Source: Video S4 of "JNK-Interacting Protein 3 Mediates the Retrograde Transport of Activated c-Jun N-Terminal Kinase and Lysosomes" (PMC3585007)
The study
The authors image fluorescently tagged cargos in sensory axons of the posterior lateral line (pLL) nerve in intact, living zebrafish, and compare wildtype fish with mutants lacking Jip3, a scaffold protein reported to bind motor proteins and the kinase JNK.

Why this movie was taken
It is the wildtype recording for the lysosome experiments. The fish is 3 days post-fertilization, in agarose with the anaesthetic tricaine. DNA encoding Lamp1-mTangerine, a fluorescent lysosome marker, was injected at the zygote stage and is expressed in only a few neurons; here two axons of the pLL nerve carry it. Single panel, greyscale: bright signal is Lamp1-mTangerine. The cell bodies lie toward the left and the axon terminals toward the right, so left to right is anterograde and right to left is retrograde. Confocal imaging of a single plane, stated for these experiments as 3-5 frames per second; the printed clock is in seconds and runs from 0 to about 108 s. Scale bar 10 µm.

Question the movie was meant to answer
How do Lamp1-labelled lysosomes behave in the axons of a normal living fish: do they move, in which direction or directions, and how often?

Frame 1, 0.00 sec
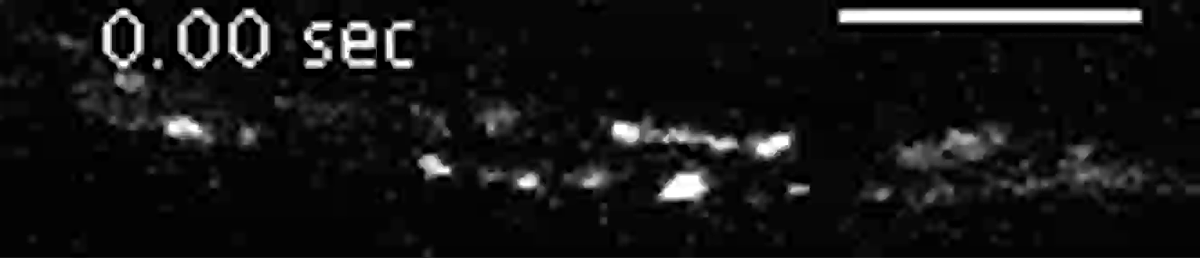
These two sensory axons of the pLL nerve are supply lines between cell bodies near the ear and terminals at lateral line neuromasts along the trunk. Lamp1-mTangerine sits in the membrane of lysosomes and late endosomes, and probably also of some carriers delivering new Lamp1, so not every labelled body need be a mature, degradative lysosome. From other neurons, axonal microtubules are known to point their plus ends toward the terminal: kinesins carry cargo outward, while dynein returns it toward the cell body, where much degradation is completed. Jip3 is a candidate link between cargo and these motors; this wildtype axon pair sets the baseline of direction and frequency against which its loss can be judged.

At the start, Lamp1 is concentrated in discrete organelles strung along two closely spaced, roughly parallel axons, rather than filling them evenly. Several bright bodies about 1 µm long, some larger, lie among dimmer puncta, and in one axon a fainter streak joins two bright bodies, which could be a tubule or several small carriers too close to resolve. The weaker, diffuse signal toward the terminals may reflect axon leaving the single focal plane rather than fewer lysosomes. One frame cannot separate moving from parked organelles; displacement along each axon will.

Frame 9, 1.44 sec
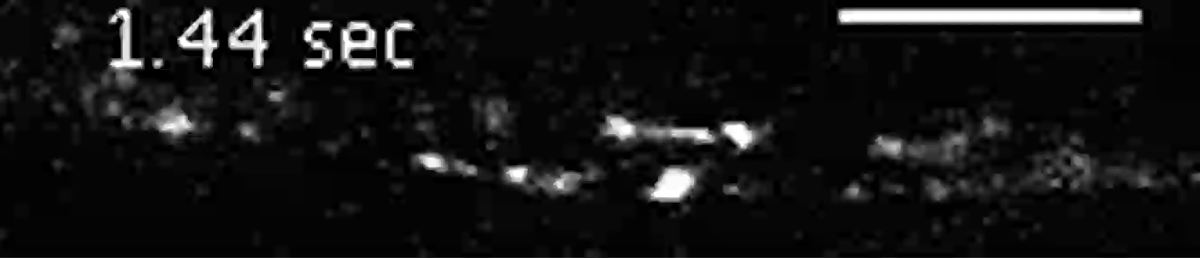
Some Lamp1 organelles are already travelling retrograde, toward the cell bodies, while neighbours nearly stay put. In the upper axon, the larger body on the terminal side of the streak runs steadily back about 1 µm in 1.44 s (roughly 0.7 µm/s) and closes on the bright body ahead of it. In the lower axon, a small punctum covers about 2 µm, fastest at first, and dims, perhaps as it leaves the focal plane. Another moves about 1 µm and draws close to its neighbour. The largest lower body shifts only a few tenths of a micrometre, much like several others, so slight drift of the tissue could account for that.

These speeds suit dynein, known to carry lysosomes and late endosomes inward, though no motor is labelled here. The streak's terminal-side end also retreats, so it is probably mobile membrane rather than a fixed tether. No clear anterograde run appears yet, but 1.4 s is too short to exclude one.

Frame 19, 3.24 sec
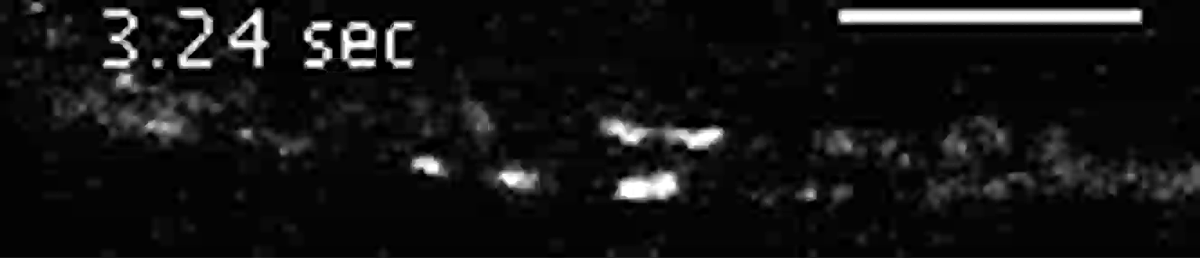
Retrograde transport continues, and the largest lysosome in the lower axon is now part of it. Its leading edge advances about 1 µm toward the cell bodies and its trailing edge somewhat less, while the two bright bodies ahead barely move. I earlier put its small shift down to possible drift, but this looks like real transport, at roughly 0.4–0.5 µm/s. It also resolves into two lobes, either one organelle stretched by uneven pulling or two travelling together.

In the upper axon, the larger body keeps up about 0.8 µm/s, shortening its gap to the nearly stationary body ahead by more than 1 µm. This steady pace suits continuous motor engagement, probably by dynein. Farther along the lower axon, the trailing punctum reaches its neighbour by about 2 s and the two stay unresolved; they may have overlapped, docked or fused.

Anterograde traffic has started too, but only faintly. From about 1.7 s a dim carrier leaves the bright body nearest the cell bodies, passes a parked punctum and covers about 2.5 µm outward at roughly 1.5 µm/s, probably on kinesin. Its dimness beside the inward lysosomes suggests a small carrier, perhaps one delivering new Lamp1.

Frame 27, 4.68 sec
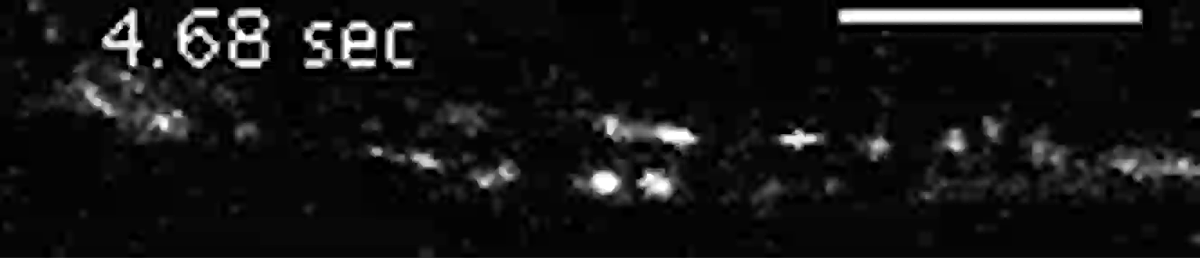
The double-lobed lysosome in the lower axon has come apart. The leading body pulls about 1 µm toward the cell bodies, while its partner barely moves and a dark gap opens between them by 3.78 s. A thin bridge seems to reappear near 4.1 s, too briefly to call a tether. This favours two organelles travelling together over one stretched organelle, though fission of a single lysosome would look the same. Probably dynein stayed engaged on the leader, while the follower paused through motor detachment, opposing kinesin or local anchoring.

In the upper axon, the large body continues retrograde but slows to about 0.5 µm/s, still joined to its neighbour by faint membrane. Behind it, a dimmer punctum emerges from the haze and runs steadily back at about 1.1 µm/s, so small carriers share this inward traffic.

The dim outward carrier in the lower axon keeps going. It covers roughly another 3 µm at nearly 2 µm/s and by 4.68 s is closing on the inward end of the second bright body ahead of the split pair, which itself stays put. A run of this length in a straight line makes anterograde transport convincing, and it is faster than the inward runs beside it.

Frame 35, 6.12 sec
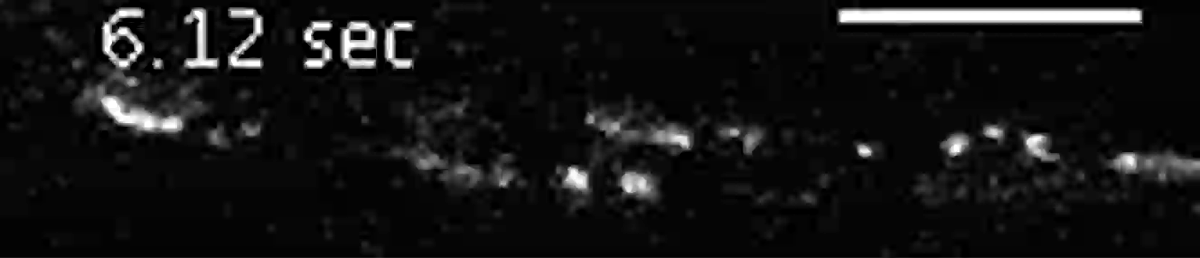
Inward transport is stop-and-go, and each lysosome seems to keep its own timing. In the lower axon, the follower left behind at the split is moving again: it covers about 0.6 µm while the leader makes about 0.9 µm, so both travel retrograde and the gap still widens. Its halt was therefore brief, arguing against firm anchoring; motor detachment or a short tug-of-war is more likely.

In the upper axon, the large body has nearly stalled, while the dimmer punctum behind it keeps up about 1.1 µm/s and closes in, spreading and dimming as it comes. The next punctum waits until about 5.6 s, then creeps inward. Three bodies nearer the terminals nearly hold position, so tissue drift cannot explain these runs.

Near the cell bodies, a curved row of Lamp1 membrane sharpens without net travel, probably as it enters focus. From about 5.6 s a second faint carrier leaves its terminal-side end and heads outward; it has moved under 1 µm so far, so its run is only beginning. The first outward carrier can no longer be resolved from the bright body it reached, by overlap, docking or fusion.

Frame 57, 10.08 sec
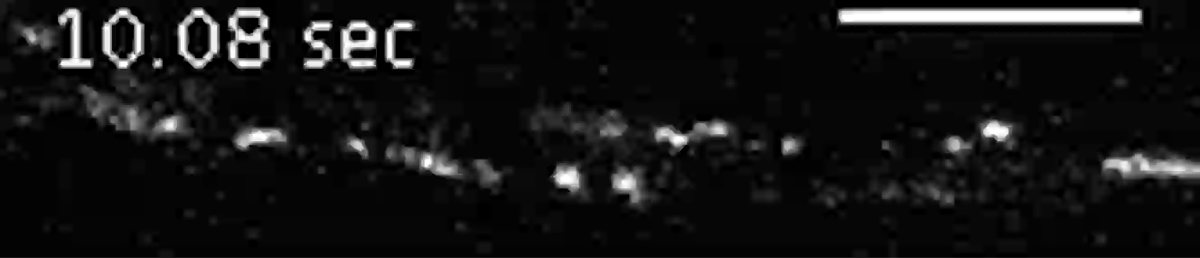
Anterograde transport now carries a large, bright organelle as well as faint carriers. Near the cell bodies, an elongated organelle separates from the terminal-side end of the curved row. From 8.82 to 10.08 s, both its edges advance toward the terminals at about 1 µm/s as a gap opens behind it, which focus alone would not explain, and it comes to overlap a small parked punctum. The fainter carrier ahead of it runs outward about 4.5 µm at 1.4 µm/s, then parks by about 9.4 s. Kinesin probably drives these runs; the cargo could be lysosomes or carriers delivering new Lamp1. In cultured neurons, newly made LAMP proteins mostly enter axons in outward carriers distinct from lysosomes (PMC11868546).

Retrograde traffic continues in the upper axon, where one punctum covers about 2.5 µm (0.6 µm/s). The dimmer one ahead slows and draws up to the stalled large body. Nearer the terminals, the rearmost of three bodies creeps inward until it overlaps its neighbour, while the other two stay put. The split pair in the lower axon stalls by about 7.4 s, so both members share this stop-and-go behaviour.

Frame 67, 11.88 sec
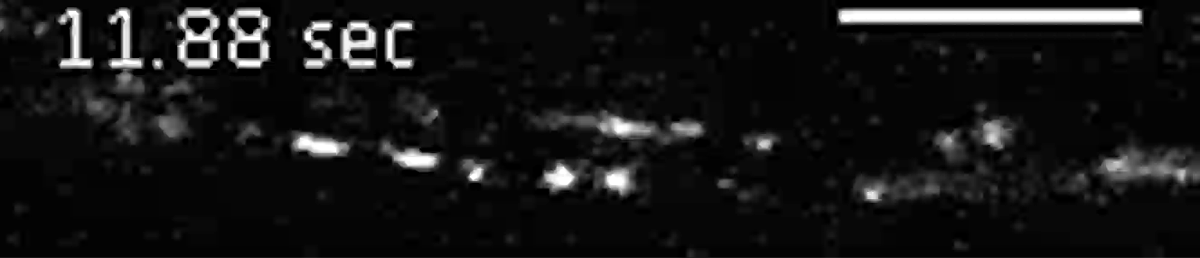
The anterograde organelle near the cell bodies runs straight past a parked lysosome without carrying it along. It lengthens as its front advances, and by 11.34 s a gap separates it from a dim blob at its rear. That blob lies where a small parked punctum has been since the start, so it is probably this resident rather than a shed piece. The main body averages about 1.1 µm/s and reaches the fainter outward carrier, which had stopped ahead of it. By 11.88 s they appear as one compact body, which could be overlap, docking or fusion.

In the upper axon, the stalled large body seems to resume its retrograde run, moving about 1.5 µm and blending with the membrane of the body ahead. The punctum trailing it covers nearly 1 µm, then halts by about 11 s. The split pair in the lower axon only creeps inward.

Toward the terminals of the lower axon, another punctum arrives retrograde, covering nearly 2 µm at about 1.3 µm/s before pausing near 11.9 s. It brightens as it comes, although focus may contribute, since others blur simultaneously.

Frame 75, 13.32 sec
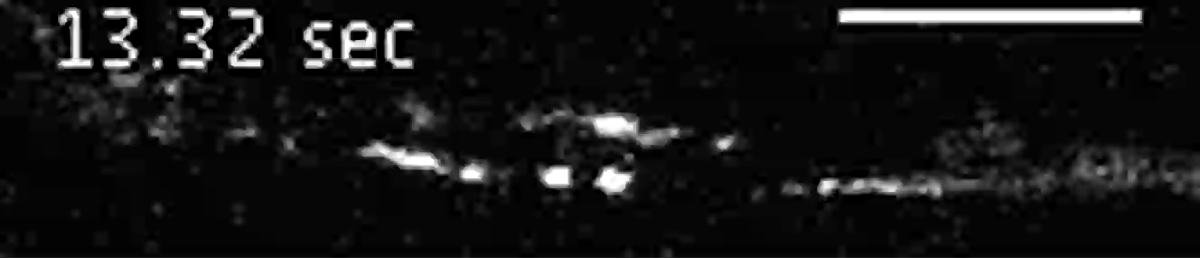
Opposing runs now pass through the same lower axon, so it carries Lamp1 both ways at once. Near the cell bodies, the outward organelle starts slowly, then covers nearly 2 µm in the last 0.9 s (about 2 µm/s), stretching slightly as it goes. It reaches a lysosome that has stayed still, and by 13.32 s they form one continuous profile, through overlap, docking or fusion. Probably kinesin keeps driving this run. Behind it remain the parked punctum and a dim fragment, without clear net travel.

Nearer the terminals, the punctum that had paused starts retrograde again after about 12.4 s, covering roughly 1.4 µm at 1.6 µm/s. Behind it lies a thin line of Lamp1 about 4 µm long, perhaps a membrane tubule or a file of carriers; neighbours blur meanwhile, so changing focus may contribute to its sharpening. A dim punctum ahead comes outward toward it at about 1.7 µm/s, and by 13.3 s they have almost met, so opposing carriers share this stretch too.

In the upper axon, the halted trailing punctum resumes at nearly 1 µm/s, while the large body is almost still again. The split pair stays put.

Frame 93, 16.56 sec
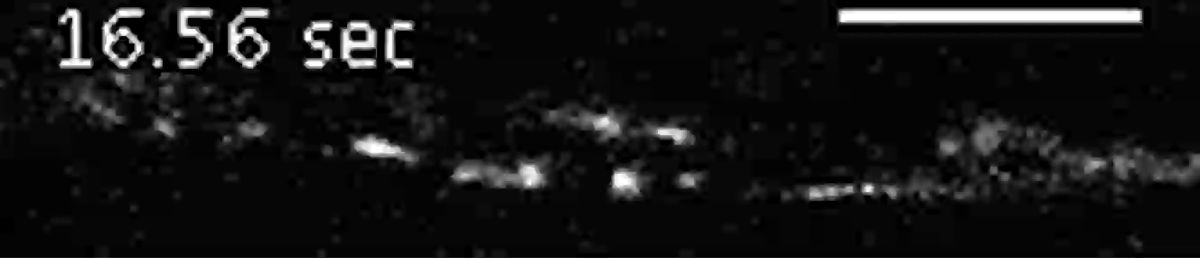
The outward organelle's cargo passes through the lysosomes it meets, and a body goes the other way. From 13.3 s the combined profile touches the next lysosome at about 15 s, and the signal beyond it becomes a dim streak joining that lysosome to the leader. This lies on the path and near the speed of the outward organelle (about 1.2 µm/s), so the carrier probably kept running on kinesin. What stays behind shifts inward by more than 1 µm after 15 s, either the former resident or a part of the bright arrival.

The split pair separates in opposite directions, which drift cannot produce: the leader creeps about 0.9 µm inward, while the follower edges 0.3–0.4 µm outward. Opposing motors on one lysosome could explain this, as could a slack tether or diffusion.

The punctum nearer the terminals pulls clear of the thin Lamp1 line and runs inward about 4.6 µm at 1.4 µm/s, probably on dynein. The dim outward punctum it met probably continues the other way along the line until about 15.5 s. The line's inward end creeps after the departing punctum.

In the upper axon, the trailing punctum reaches the large body by about 15 s. The large body then stretches inward and dims, perhaps partly by defocus, and a gap reopens.

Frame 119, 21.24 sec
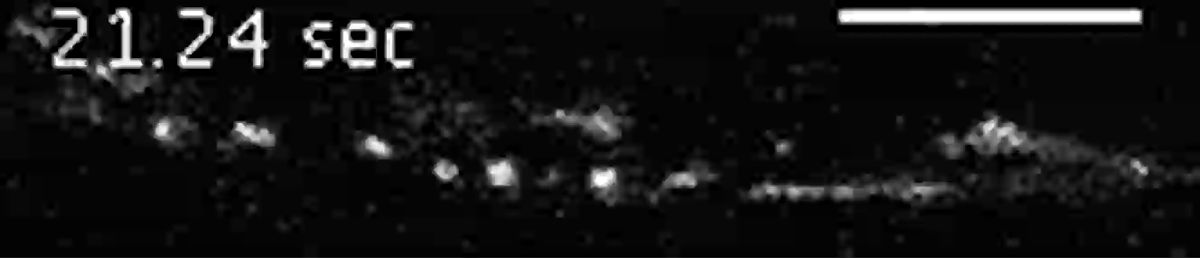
One outward carrier now threads past the whole row of lower-axon lysosomes while another body runs back. The dim streak ahead of the leader moves outward between leader and follower, overlaps the follower at about 19 s, emerges on its terminal side and gains another 2 µm, at about 1.5 µm/s throughout. Kinesin probably drives it past bodies that do not follow. The fast inward punctum had reached the follower by about 18.2 s and seems to stop there, so the two are different carriers.

At the same time, the bright part of the compound profile runs retrograde about 4 µm at a steady 0.9 µm/s, reaching a small parked punctum by 20.7 s, while a smaller remnant pauses, then follows for about 1 µm. This favours docking or overlap over complete fusion, though I cannot tell which original partner it was. Leader and follower only creep inward, so the follower's earlier outward shift was brief.

In the upper axon, a small punctum moves outward about 3 µm at 0.8 µm/s, while a dim piece of the large body departs inward at a similar rate. The trailing body fades, through defocus or by joining its stationary neighbour. The thin line lengthens to over 6 µm, suggesting a tubule extending or coming into focus.

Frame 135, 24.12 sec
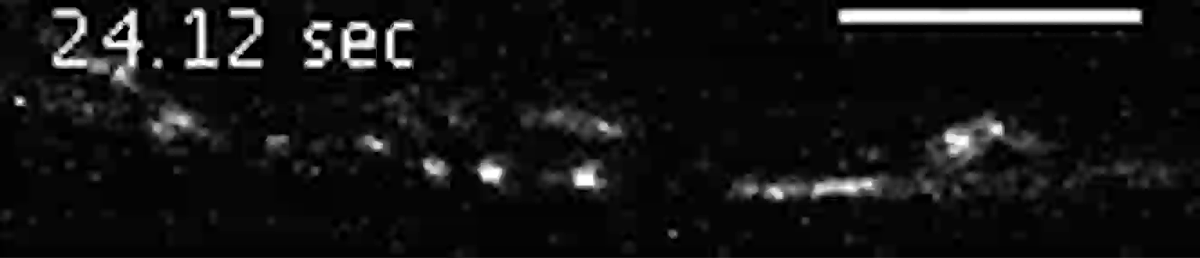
Outward transport now dominates part of the lower axon. The carrier that passed the follower reaches the thin Lamp1 line by about 22.1 s; a bright segment then advances along the line, for a total of about 5.5 µm at nearly 2 µm/s. This continuous path suggests kinesin carrying the same organelle along a track the line also lies on, though redistribution of membrane within a tubule is possible. From the line's terminal-side end a smaller bright spot meanwhile starts inward toward it, and that end fades behind the spot.

Near the cell bodies, the elongated organelle goes the other way. From about 22.1 s it runs inward roughly 2.4 µm at 1.2 µm/s and joins the nearly stationary body ahead. It leaves a small punctum behind by 22.7 s, less than 1 µm outward of where the resident punctum had been parked. The resident was therefore probably passed and slightly displaced rather than shed by fission, so lysosomes in this narrow axon can slide past one another.

The upper-axon punctum continues outward intermittently, strengthening the earlier suspicion. The split pair only creeps inward.

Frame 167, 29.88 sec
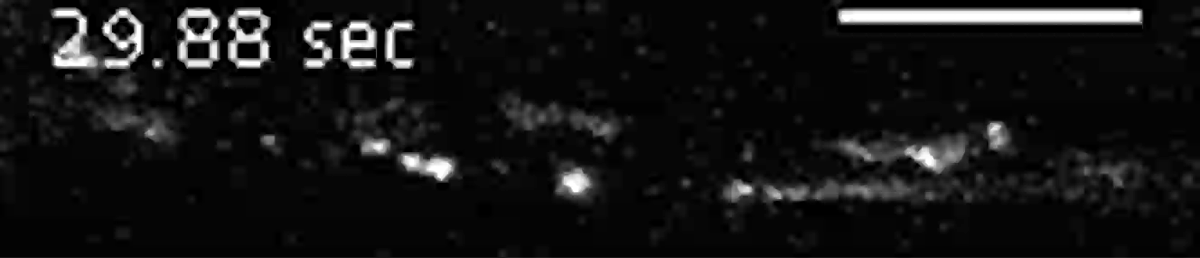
The lower axon's long-stalled leader is on the move again. It runs retrograde about 1.7 µm, averaging only 0.3 µm/s, with most of the travel after 25 s, while the body ahead shifts less than 1 µm. By about 29 s they are continuous, yet two lobes resolve again at 29.88 s, so docking or overlap fits better than completed fusion. The former follower and the small parked punctum near the cell bodies barely move, so tissue drift cannot explain this. Dynein probably engages intermittently here or works against a load.

On the thin line, the outward carrier advances another 3 µm to the terminal-side end by about 26 s, then is lost. The inward spot crosses it at about 24.5 s and runs on to near the line's other end at about 1 µm/s, so opposing carriers pass here.

In the upper axon, the outward punctum reaches a cluster nearer the terminals at about 25 s and can no longer be resolved. That cluster is coming apart: its brightest body moves inward about 1 µm while a smaller one stays put. From about 27 s a faint Lamp1 streak extends a few micrometres ahead of the moving body, perhaps a tubule drawn out by motors. A faint carrier leaves its terminal side outward from about 28 s.

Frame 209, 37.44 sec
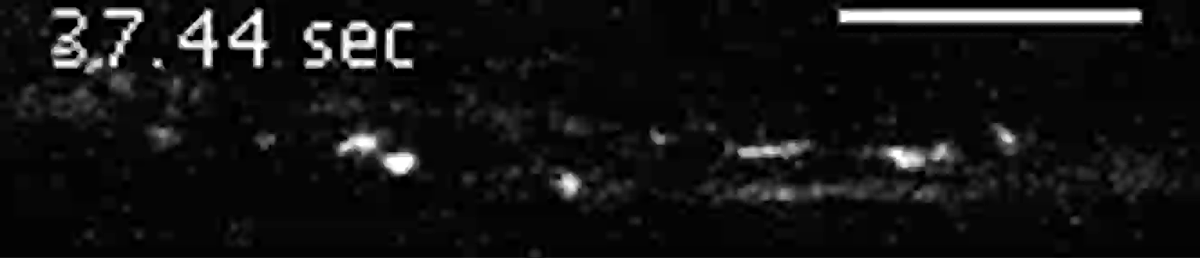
The upper axon now sends off a long Lamp1 organelle of its own. The faint streak near the terminals brightens and extends toward the cell bodies; between 36.18 and 37.44 s a piece about 2 µm long parts from the brightest body behind it and runs inward at roughly 1–1.4 µm/s, while that body barely moves. This supports the tubule idea: dynein may draw membrane from a held lysosome until it breaks, though an elongated carrier leaving a cluster would look similar. Ahead, a faint punctum leaves a stationary body and probably runs outward at about 1 µm/s from 35 s, so opposing traffic approaches in this axon too.

In the lower axon, the leader's docking partner leaves it by 31–32 s, creeps inward about 1 µm and joins the next body ahead, again favouring docking over fusion. The leader then creeps and finally advances about 0.7 µm in 1.3 s, closing the gap. The former follower remains nearly parked, while a faint carrier leaves the inward end of the thin line at about 33.5 s and approaches it at 0.7 µm/s.

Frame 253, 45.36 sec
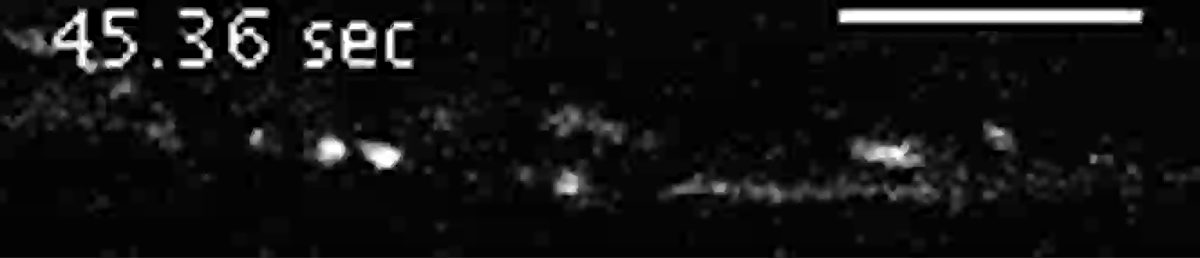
Opposing Lamp1 carriers meet and pass in the upper axon without stopping each other. The long organelle keeps running retrograde, its front covering nearly 4 µm by 41.4 s (about 0.9 µm/s). The small punctum I called probably outward now clearly is: it overlaps the organelle at about 39–40 s, emerges on its terminal side and continues at a similar speed, about 6 µm in all. Separate microtubule tracks in one axon, with dynein and kinesin on different cargos, would allow this, though neither is visible here. By about 44.8 s the punctum meets the nearly stationary body behind and can no longer be resolved, so it may have docked, overlapped or fused. The long organelle then spreads and dims, through defocus or break-up.

In the lower axon, a small carrier leaves the former follower's side and runs inward about 3.5 µm to the leader between 38 and 40.3 s (1.6 µm/s). The body ahead of the leader stretches inward, then rounds up about 1 µm on, leaving a gap: again docking, not completed fusion. The former follower shifts about 0.5 µm outward and back. The thin line's inward end advances just over 1 µm, slowly, as an extending tubule or a file of carriers might.

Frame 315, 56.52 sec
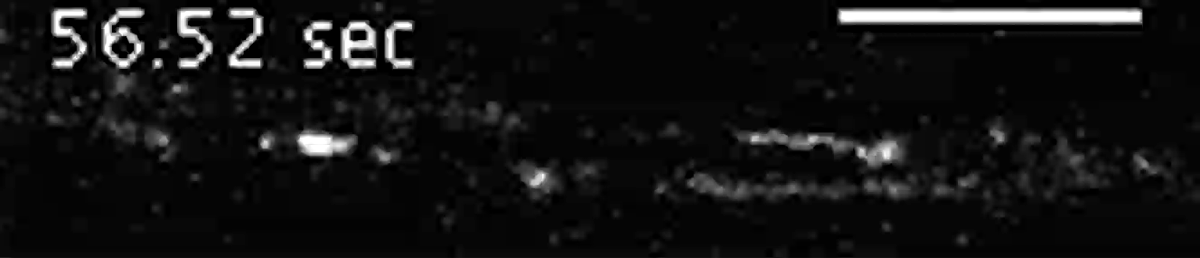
Both axons are busy in both directions, including around a held Lamp1 body. In the upper axon, an outward punctum emerges on the terminal side of that parked body at about 46.2 s, probably the one that met it earlier, and runs on about 5 µm at 1.5 µm/s. A second carrier sets out from the faded long organelle at about 48 s, runs outward at 1.6 µm/s and merges with the held body's side near 55 s. A third leaves a parked body nearer the terminals at 53.5 s. Meanwhile the held body grows a second long extension, whose inward tip advances 3–4 µm; at 56.52 s they still form one thin profile about 5 µm long. Dynein may draw tubules from it, although a file of carriers remains possible.

In the lower axon, the leader moves inward over 1 µm by about 51 s and merges with the nearly stationary body ahead; their later dim tail leaves fusion unproven. A dim punctum creeps inward at 0.5 µm/s, and the former follower resumes inward travel late.

Bright carriers enter the thin line's terminal end at 45 s and travel its length inward at about 0.9 µm/s. As they near its inward end, that end draws back over 1 µm within about 1 s. The first then leaves the line and reaches the follower by 57 s.

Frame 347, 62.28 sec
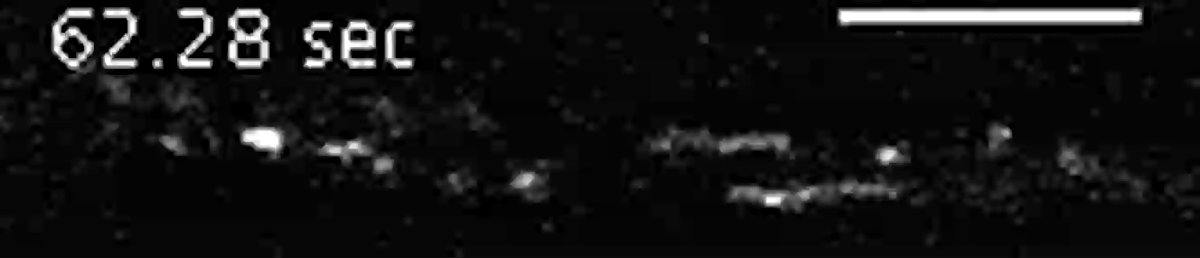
The parked lysosome in the upper axon releases its second long extension. By 58.50 s a gap opens at its base, and the freed organelle, still about 4.5 µm long, travels retrograde at about 0.7 µm/s before slowing after 60 s; the parent body stays put. Repeated release suggests dynein drawing out tubules until they break, although carriers leaving one after another remain possible. As the gap opens, a faint carrier leaves the parent's other side and runs outward about 5 µm at 1.2 µm/s, so one site handles traffic both ways.

In the lower axon, the compact body near the cell bodies moves inward nearly 2 µm, leaving an elongated piece almost stationary by 59.40 s. That piece may be its former partner or the dim punctum behind, so full fusion remains unsupported. By 61.38 s the body overlaps a small parked punctum ahead.

Two small carriers emerge in turn from the former follower's inward side and run retrograde at about 1.3 µm/s. Each approaches from the thin line, reaches the follower and reappears beyond it about a second later, so they probably pass it rather than bud from it; the follower stays nearly parked. The thin line's inward end retreats over 2 µm between 60.3 and 62.3 s, through retraction, outward movement or defocus.

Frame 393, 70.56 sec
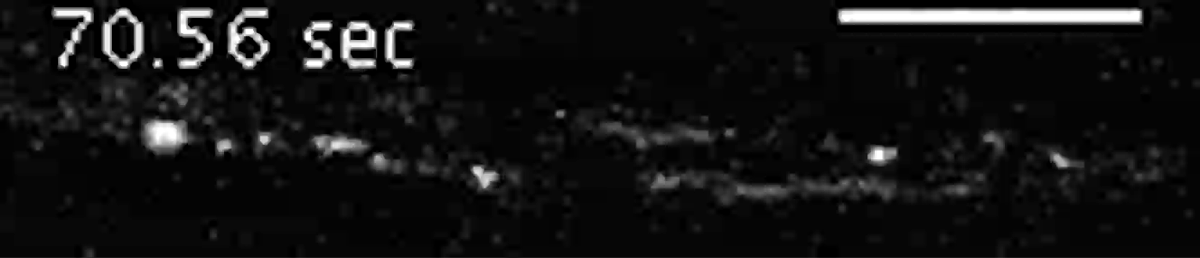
The lysosome nearest the cell bodies keeps moving retrograde and appears to take up a partner. It covers about 3.2 µm, starting near 0.8 µm/s and slowing to about 0.3 µm/s once it meets a dimmer body by about 65 s. The two travel as a lobed pair until 70.56 s, when they form one rounded profile. Fusion is possible, but earlier pairs came apart again. Its previously overlapped parked punctum stays behind, which favours passing.

In the lower axon, the first small carrier passes the stationary elongated piece and that parked punctum and chases the front lysosome, about 5.5 µm in all. The second runs inward about 2 µm, then parks behind the elongated piece. The former follower creeps inward over 1 µm while the upper axon's parent body stays put, so this is not drift. The thin line regains its inward reach and spans about 11 µm. Two more faint carriers leave its tip, at about 64 and 67 s, and reach the follower at 1.6–1.9 µm/s, so the line feeds retrograde traffic.

In the upper axon, the freed organelle moves at about 1 µm/s, stalls near 64–69 s, then advances again, suggesting intermittent dynein engagement. A small punctum leaves its terminal side at about 65 s and moves outward, slowly then faster, toward the parent body: anterograde traffic continues too.

